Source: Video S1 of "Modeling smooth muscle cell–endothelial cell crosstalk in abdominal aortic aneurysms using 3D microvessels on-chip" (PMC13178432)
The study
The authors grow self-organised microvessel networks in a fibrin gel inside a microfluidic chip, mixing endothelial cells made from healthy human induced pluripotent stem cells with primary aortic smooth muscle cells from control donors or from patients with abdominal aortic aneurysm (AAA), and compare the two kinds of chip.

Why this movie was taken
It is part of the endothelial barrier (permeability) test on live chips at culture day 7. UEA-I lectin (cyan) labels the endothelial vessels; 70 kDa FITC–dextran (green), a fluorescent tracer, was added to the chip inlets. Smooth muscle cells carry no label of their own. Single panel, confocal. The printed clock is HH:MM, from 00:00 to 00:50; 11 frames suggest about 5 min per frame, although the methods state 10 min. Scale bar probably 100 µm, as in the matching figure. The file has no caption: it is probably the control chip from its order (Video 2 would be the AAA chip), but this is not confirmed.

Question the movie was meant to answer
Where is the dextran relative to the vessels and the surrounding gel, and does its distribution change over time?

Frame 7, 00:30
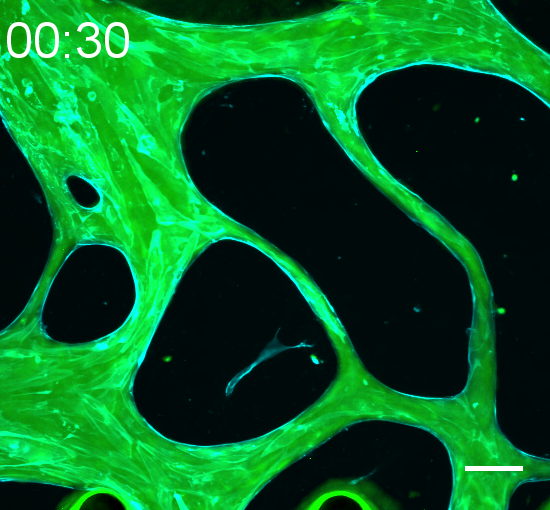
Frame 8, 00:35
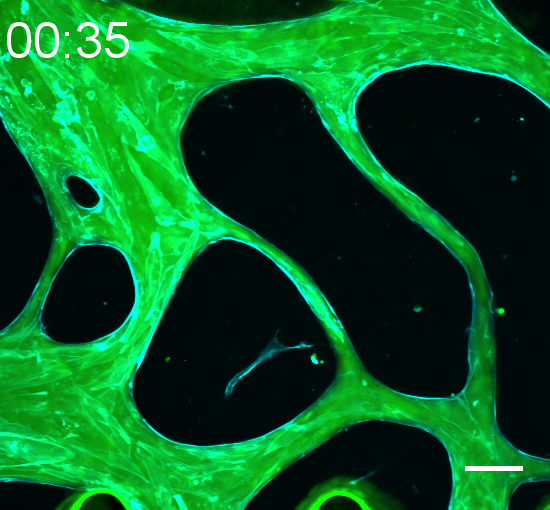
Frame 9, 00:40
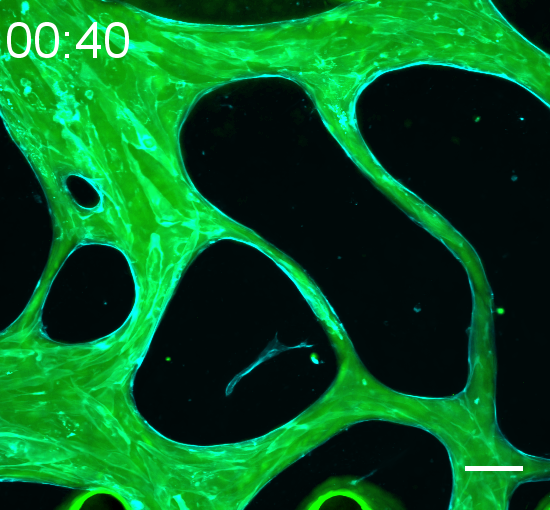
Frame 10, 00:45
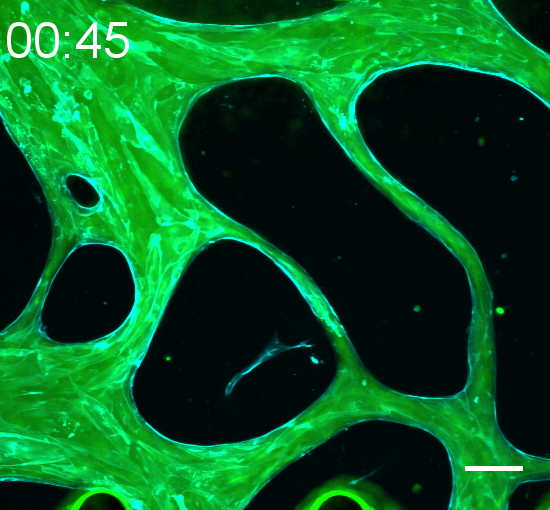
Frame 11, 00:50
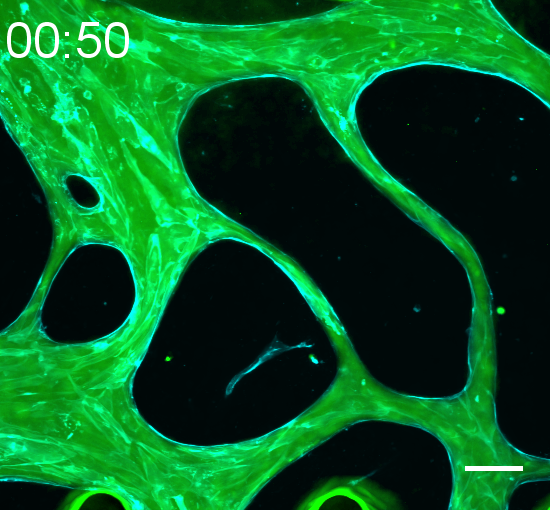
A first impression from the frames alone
Late leak is one-sided: one island along the upper trunk gains dextran and its neighbour does not. Seen: haze appears in the large island at 00:40, grows in each of the next two frames and reaches about 140 µm from the trunk by 00:50. The island on the other side of the long branch borders the same upper trunk but stays visibly dark, as do the triangular island and the far end of the large island. Known: 70 kDa dextran diffuses through hydrogels over roughly 100 µm in minutes, so a uniformly leaky trunk should feed both islands. Inference: the source is local. It could be a weak wall stretch, a junctional opening, a patch lacking mural support, or a gel passage above or below the trunk that reaches only this island. The delay of about 40 min suggests either a barrier that loosens during the test or a front arriving from elsewhere.

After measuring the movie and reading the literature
Dextran reaches gel islands at different times
In one vessel chip, faint tracer appears after about 40 minutes in one pocket of gel below a large vessel but not in the pocket beside it; gel above that same vessel lit up earlier, and the movie cannot tell whether the tracer leaked locally through the wall or spread through the gel.

Cause and route are untested: the movie gives no depth and no raw values, and the one test I could make of the leading idea was partly against it.

What is seen. Late in this control-chip movie, faint dextran enters the end of the large gel island under the upper trunk. Near the trunk the lit area goes from 1% at 00:35 to 22, 43 and 66%, while the matched strip of the neighbouring island stays at 5% or less. The haze reaches a median of 108 µm. Position and sharpness are stable and the vessel is dimming, so this is not drift or blur. The observation stands, for one pair of islands in one movie.

What was missed. Five of 11 islands show tracer by 00:50. The gel above the same trunk starts at 00:10-00:15 and ends several times brighter than the large island. The trunk is therefore not bordered by tracer on one side only, and a barrier that loosens at 40 min is unlikely.

What it may mean. Two accounts are about equally likely, 40% each. One is tracer coming past the trunk from gel that filled earlier: the order fits, the neighbour lies next to gel that filled late, and cross-sections of a similar chip seem to show dark space to one side of vessels. The other is leakage through stretches of wall: signal is highest at the walls, the sides of the island are more lit than its centre, and a small island far from the early gel lights too. At equal distance from the early gel the two islands differ strongly (53 against 3.5% at 180-220 µm), so a simple front does not suffice.

A caution. Pixels read exactly zero and then jump in steps of about six. The haze is only a few steps above a hidden floor, so the delay is a threshold crossing.

Other movie. In Video 2, 1 of 5 measured islands starts part flooded, with tracer strongest along its lower wall; the other 4 fill later. At the end 5 of 5 have slightly darker rims than interiors, which may be a projection effect. Unequal filling repeats; the late one-sided haze does not.

The paper. Fig. 5L shows this chip as control and 5M plots a small average rise after about 20 min. Island differences are not discussed in the passages read. A related chip reports local endothelial disruptions.

Verdict. Real, faint and ordinary: patchy tracer spread, mainly a caution about averaged leakage.

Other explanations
1. Local leak through stretches of the trunk and left-sheet wall (about 40%, equal to the front). For: signal highest at walls, wall sides more lit than the centre, and the tiny left-sheet island lights at the same time; Video 2 has 1 clear wall-side flood. Against: tracer fills the trunk from 00:00 but haze appears at 00:40, so it would have to be slow and hidden by the floor; gel on both sides of the trunk fills, so not one-faced.
2. Display floor alone: a slow, modestly unequal leak with one island crossing the black level first (about 12%). For: exact zeros and 6-count steps. Against: large island 13.2 near the trunk wall at 00:50 against 0.63 in the neighbour. It probably shapes the apparent delay under any account.
3. Barrier loosening during the test (about 5%). For: late onset; averaged control curve rises late. Against: top gel was filling from 00:10.
4. Out-of-focus light, drift or bleaching (about 3%): against, stable sharpness and position while vessel green falls. No z-stack, so not fully excluded.

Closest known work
Nearest: PMC11252484 (opened): the same type of chip (idenTx9, fibrin, hiPSC endothelium), 70 kDa FITC-dextran to examine local barrier integrity, and local disruptions of the endothelial layer in astrocyte cultures. Same: patchy barrier in a self-organised network. Differs: pericytes and astrocytes, no order of island filling in the passages read. Left as new: only the order and inequality of filling in one field.
PMC13178432 (source, opened): same movie and assay, averaged leakage only.
PMC8452600 (opened): parent chip; more 70 kDa leakage without smooth muscle cells; no spatial order in the passages read.
PMC12821219 (opened): models flow in vessels and surrounding gel, with leakage into the gel and back; no island map in the passages read.
PMC9636829 (opened): junctions reorganise to prevent transient leaks; patterned brain microvessels.
PMC6764995, PMC6944695 (opened): nothing matching in the passages searched. PMC13083807 (opened): no match for dextran, permeability or leak.

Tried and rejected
- Simple distance-driven front: not supported; at equal distance from the top gel the two islands differ strongly, and a farther tiny island lights.
- Drift and bleaching as causes: rejected; defocus unlikely.
- Bright rim along every wall as a sign of uniform leak: not found in the interior islands tested; median G-B a few pixels from the wall is 0.
- Gradient in the top gel pointing to its source: flat except at the wall, uninformative; its source is off-frame.
- The neighbour's faint rise at 00:45 falls back at 00:50, so it is not counted as filling.
- Video 2 bottom island: rim against core could not be measured after excluding the bright rings.
- No diffusion constant fitted: values are clipped and stepped. My earlier remark that the speed fits free diffusion is withdrawn as untested.

